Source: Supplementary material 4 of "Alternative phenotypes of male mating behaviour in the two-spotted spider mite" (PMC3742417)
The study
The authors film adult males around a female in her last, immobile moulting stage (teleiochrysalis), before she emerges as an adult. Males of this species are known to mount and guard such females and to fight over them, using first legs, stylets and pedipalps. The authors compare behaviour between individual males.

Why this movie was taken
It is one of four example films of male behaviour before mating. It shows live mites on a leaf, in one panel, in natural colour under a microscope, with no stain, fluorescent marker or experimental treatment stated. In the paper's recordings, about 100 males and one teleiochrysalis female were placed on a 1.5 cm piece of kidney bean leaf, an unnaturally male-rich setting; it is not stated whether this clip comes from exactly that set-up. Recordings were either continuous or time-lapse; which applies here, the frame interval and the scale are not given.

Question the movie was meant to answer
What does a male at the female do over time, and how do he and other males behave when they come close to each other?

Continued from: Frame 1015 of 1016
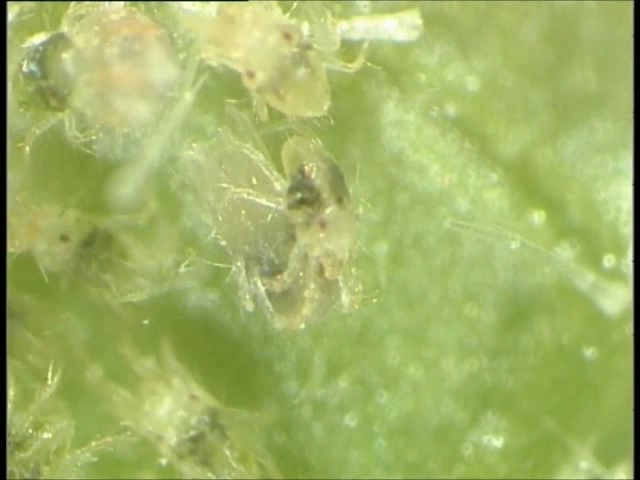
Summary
A female spider mite in her last moult cannot walk while her adult cuticle forms beneath the old one. In this species the first mate usually fathers the daughters (PMC10391926), so a male gains by reaching her early and staying. From frames 1 to 399 a probable male lay along her flank, head at her hind end, through repeated visits, including a probable male that touched his head and then climbed over him (57–89) and another that walked over him (111–135). At about 401 an experimenter's brush pressed a live mite against his head and then swept through the pair. The male found at her front afterwards, most likely the same guard, faced the challenger and raised a foreleg toward it until the brush carried it off (405–417). He held on while turning outward, stepping beside her and remounting (421–793), swung her round, and by 850 lay lengthwise with his head again at her rear. He stayed while climbed over twice (907–921) and to the end. Her skin never split. Playback is 15 times life speed to about frame 207, real time to about 695, then fast again, so frame numbers do not give durations.

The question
Mostly answered for this guard. He stayed and held on, and ignored freely walking mites even when touched or climbed over, which resembles the non-fighting sneaker tactic. Challenged with a live mite on a brush, he faced it and raised a foreleg, which in the brush test counts as a fighter's response (PMC6894581). The two readings conflict. Males can change tactic (PMC5513254; PMC6894581), but the brush also knocked him from his place, so he cannot be firmly classed. Later he turned outward as mites came near (718–727) yet tolerated being climbed on. No clear fight, takeover or use of stylets or pedipalps was resolved, and brief strikes could be missed. His identity across the sweep is inferred by elimination; the visitors' sex and the eventual mating remain unknown.

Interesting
1. The guard's head lay at the female's hind end before the brush (1–399) and again late on (825–1015). Guards strip the rear half of the old skin first and then mate (PMC10391926), so the place may give early access; the match is clear, the cause a guess. Test: score many marked males, and wash her cuticle or move its extract to her front.

2. Free visitors drew no clear foreleg threat, but the brush-borne one did (405–417), and he remounted repeatedly before settling. Being jolted, or head-to-head contact that cannot be walked away from, may raise his aggression. Confidence is low, from one event. Test: mark guards and compare an empty brush, a brush with a female and a brush with a male, at equal force.

3. Bright lines marked the female's folded legs after she was turned (409, 727), but were less striking at the end (1015). In other work females turn silvery about two hours before emerging, as air enters beneath the old skin (PMC10391926). The lines could be that, or glare at a new angle, which I think likelier because they faded when she was turned again. Test: film females to emergence under fixed, polarised light and check whether male persistence tracks the sheen.

